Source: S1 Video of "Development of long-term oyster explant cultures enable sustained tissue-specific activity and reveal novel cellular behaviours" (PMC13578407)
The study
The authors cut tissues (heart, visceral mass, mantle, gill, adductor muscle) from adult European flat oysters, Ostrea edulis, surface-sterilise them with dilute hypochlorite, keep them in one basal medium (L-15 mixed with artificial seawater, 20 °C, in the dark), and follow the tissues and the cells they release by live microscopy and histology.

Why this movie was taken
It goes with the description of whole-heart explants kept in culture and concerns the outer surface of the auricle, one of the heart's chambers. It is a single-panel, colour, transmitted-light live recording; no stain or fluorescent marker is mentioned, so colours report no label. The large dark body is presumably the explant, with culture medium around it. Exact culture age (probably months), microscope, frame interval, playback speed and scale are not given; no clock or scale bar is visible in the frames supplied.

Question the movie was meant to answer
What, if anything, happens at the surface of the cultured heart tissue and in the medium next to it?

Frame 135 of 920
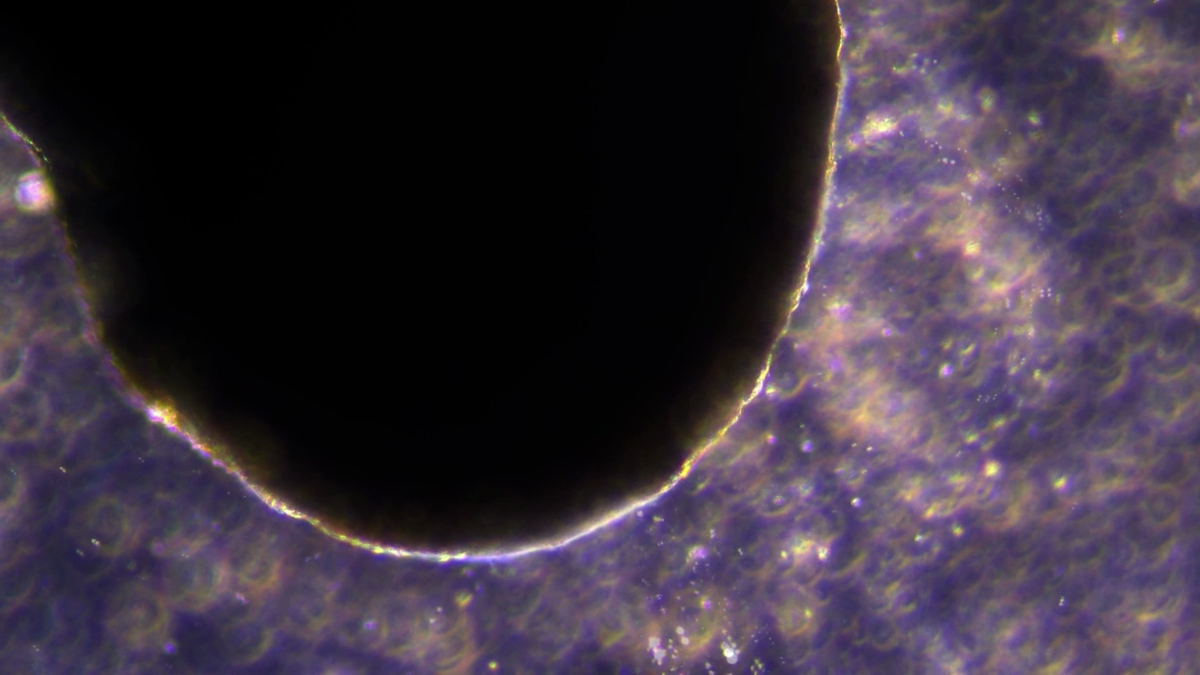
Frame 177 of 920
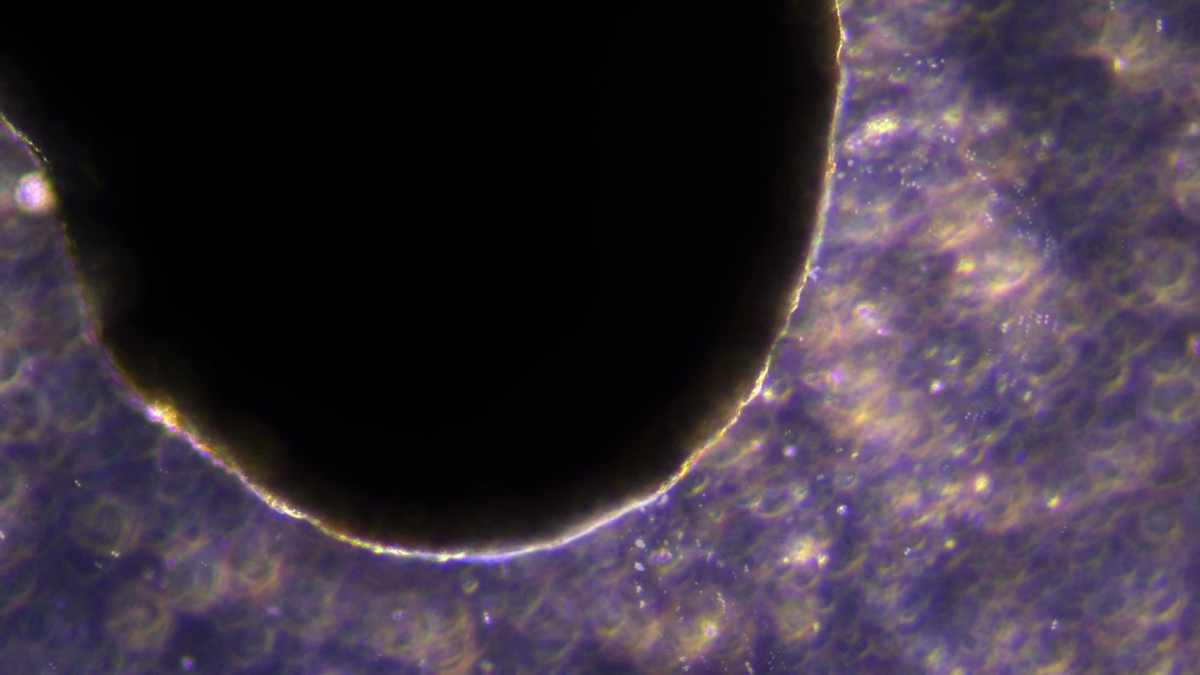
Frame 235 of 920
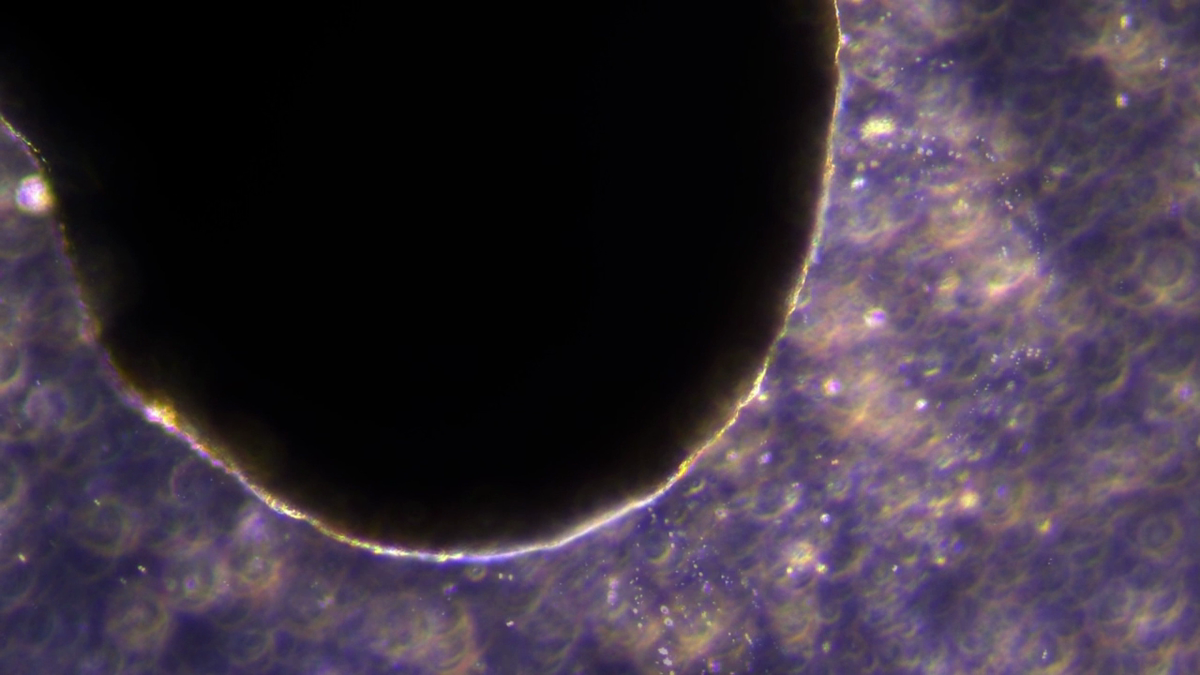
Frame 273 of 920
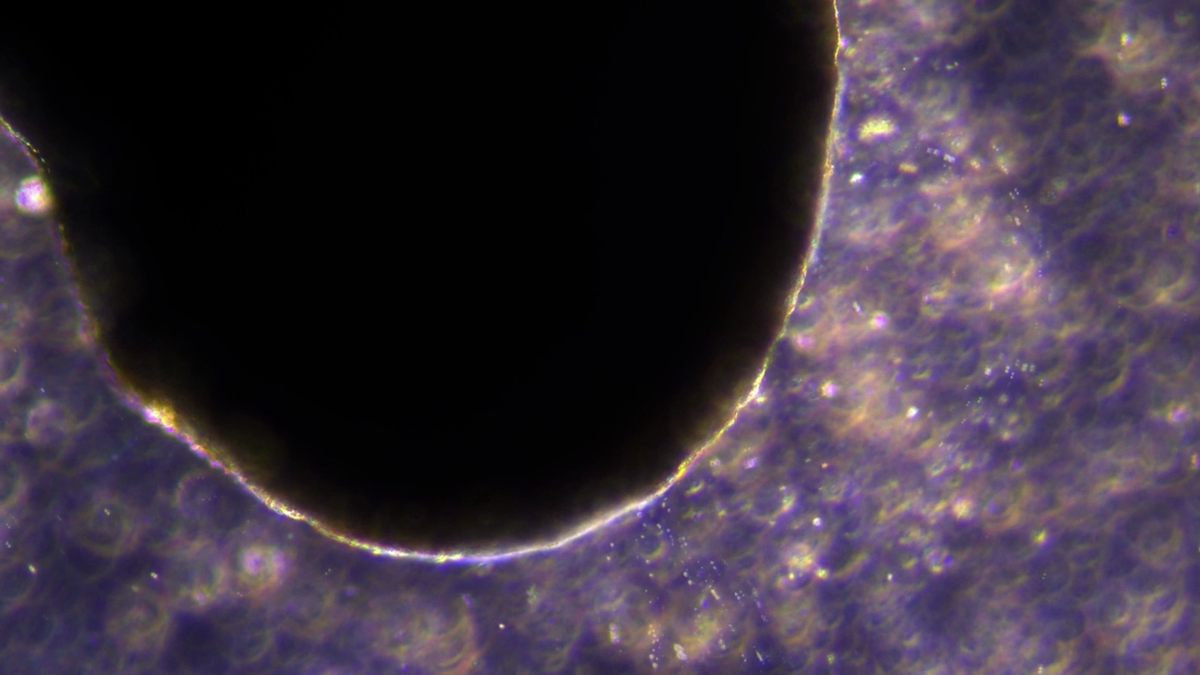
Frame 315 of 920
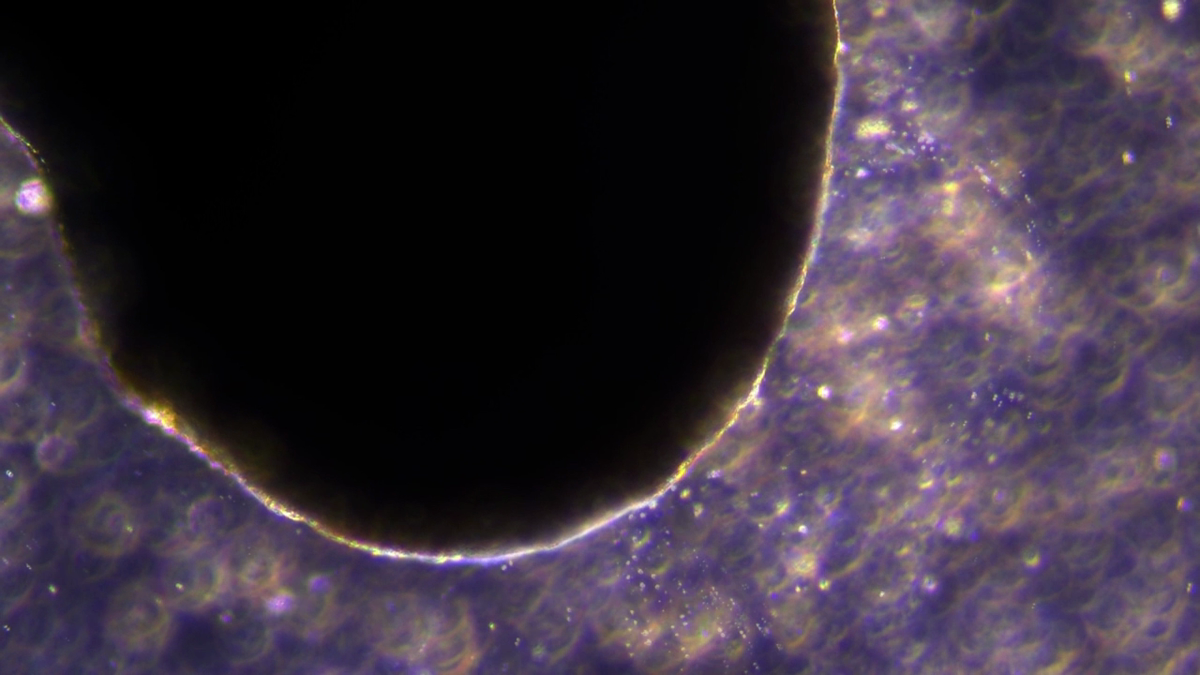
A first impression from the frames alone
Inflow and outflow sites alternate along the wall. Seen: bodies approach the wall on the far side of the stream, leave at the lower margin, approach at the lower flank, and leave again in an outward arc at the upper flank. Known: neighbouring ciliary fields beating in opposing directions produce alternating vortices on other ciliated surfaces, such as some invertebrate larvae and corals. Inference: this surface may be divided into patches of opposite beat, giving one pump site per junction. The notes treat the stream and the upper arc separately; they may be the same kind of feature. Wall curvature and convection could also give several cells.

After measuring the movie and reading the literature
Cultured oyster heart surface: fixed in- and outflow sites
In one movie of one cultured oyster heart, drifting cells and debris are drawn in along two stretches of the surface and thrown out at two others; whether newly grown cilia cause this, and whether they push in opposite directions, was not tested.

What could not be tested comes first. No cilia are resolved, none were arrested, the explant was not rotated, and there is one auricle in one movie. The cause of the flow is therefore inferred.

The flow pattern itself is there. The file contains 67 distinct images, each repeated. Linking drifting bodies gave 528 tracks of eight or more points, against two in shuffled images. Along the left wall bodies approach (about 30 of 35 track counts) and travel toward the stream (34 of 35). At the lower margin they leave (about 67 of 69). On the lower flank they approach weakly (about 49 of 55), travelling toward the stream from the other side (about 51 of 55). At the upper flank they leave (about 82 of 89 at 60-120 px, though only about 27 of 42 nearer the wall) and turn clockwise in a vortex. Three of three boundaries between inflow and outflow recur in both halves of the movie, two within 2 px and one shifted by 26 px. The stream and the upper arc thus belong to one connected pattern.

The pattern is not perfectly tidy. Weak outflow interrupts the left inflow, the point where the wall flow parts on the flank moves between halves, and flow into the upper site from above is mixed.

The authors report motile cilia on much of this surface, with bare regions left, so cilia are the likely motor. If the wall itself pushes water, bodies should move fastest close to it. They do on one left stretch, unlike beside a passive wall, but only in the later half and on few tracks; two neighbouring stretches show the opposite. Right of the stream, suction by the jet would look the same. The auricle pulses, yet flow does not follow the pulse.

Opposite beat in neighbouring patches therefore remains one reading, at about 40%. One-way beat over a patchy surface is nearly as likely at 35%: the almost still lower flank could be bare. A round microtissue in S2 Video shows mostly one-way circulation farther out, in 8 of 8 sampled sectors, but mixed flow close to it.

The passages I read mention cilia, not this flow map; no figures or supplements were available. The nearest paper I opened describes domains of differing beat and flow in mouse brain ventricles; swirls are known in bronchial cultures and wall vortices in corals. What is left as new is the setting: side-by-side inflow and outflow sites on an oyster heart surface that, by the authors' account, lacks cilia when fresh. It is a new case of a known kind.

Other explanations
1. One-directional beat over a patchy surface, with return flow making the reversal. For: non-ciliated regions reported; lower flank nearly still near the wall (0.9 at h 20-40, 3.7 at h 90-130); weak outflow on the left without reversal. Against: both sides of the stream flow toward it, but suction could do this on the right. About 35%.

2. A few local outward-pushing tufts with inflow drawn in elsewhere. For: accounts for convergence and vortex; two left stretches are slower near the wall. Against: near-wall excess at S 840-960 only, on few tracks. About 15%.

3. Convection or lamp heating. For: no rotation or heating test exists. Against: narrow fixed jet, and the same left-wall profile (weak). About 7%.

4. Pumping by the heartbeat. For: rim pulses every ~18 images. Against: correlations 0.10 and -0.04, although jet speed was unsampled in many images. About 3%.

5. Drift, tracking error or looped video. Against: shuffled control and at most 1.1 px background shift. Below 2%.

(The opposite-beat reading takes the remaining 40%.)

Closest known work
Nearest: PMC11870595 (opened, passages), mouse brain ventricle explants: neighbouring ciliated-cell domains with distinct beat orientation produce local flows of differing direction. Same: a mosaic of flows over one epithelium. Differs: natively ciliated, beat orientation measured, bead flows followed over the ventricular wall. Left as new: paired in/out sites seen side-on at an oyster auricle wall, a surface the authors say lacks cilia when fresh; the domain explanation itself is not new and is unmeasured here.

PMC5799192 (opened, passages): bronchial cultures with coexisting clockwise and counter-clockwise swirls following ciliary order. Differs: in-plane swirls, normally ciliated tissue.

PMC7200650 (opened, passages): coral wall vortices, 200-500 µm, absent when cilia are arrested. Same side view; differs: native cilia, arrest control.

PMC13319206 (opened, passages): black corals, in some instances counter-rotating vortices between neighbouring polyps, shaped by topography.

PMC7017328 (opened, passages): used only because it cites the starfish-larva vortex arrays of Gilpin et al. 2016, which I did not read. PMC7616087 (abstract only): mosaic ciliated tissues.

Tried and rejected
Every frame as a time point: only 67 distinct images.
Tracks within about 15 px of the wall: rim glitter gives both signs.
Heartbeat-driven flow: no correlation.
Near-wall profile as proof of active drive: does not discriminate near the jet; elsewhere one left stretch is for it and two are against.
Repeated hops along the left wall as extra pump sites: one track met the criterion.
Upper-flank convergence from above: mixed counts.
The microtissue as proof of one-way flow: mixed close to the body.

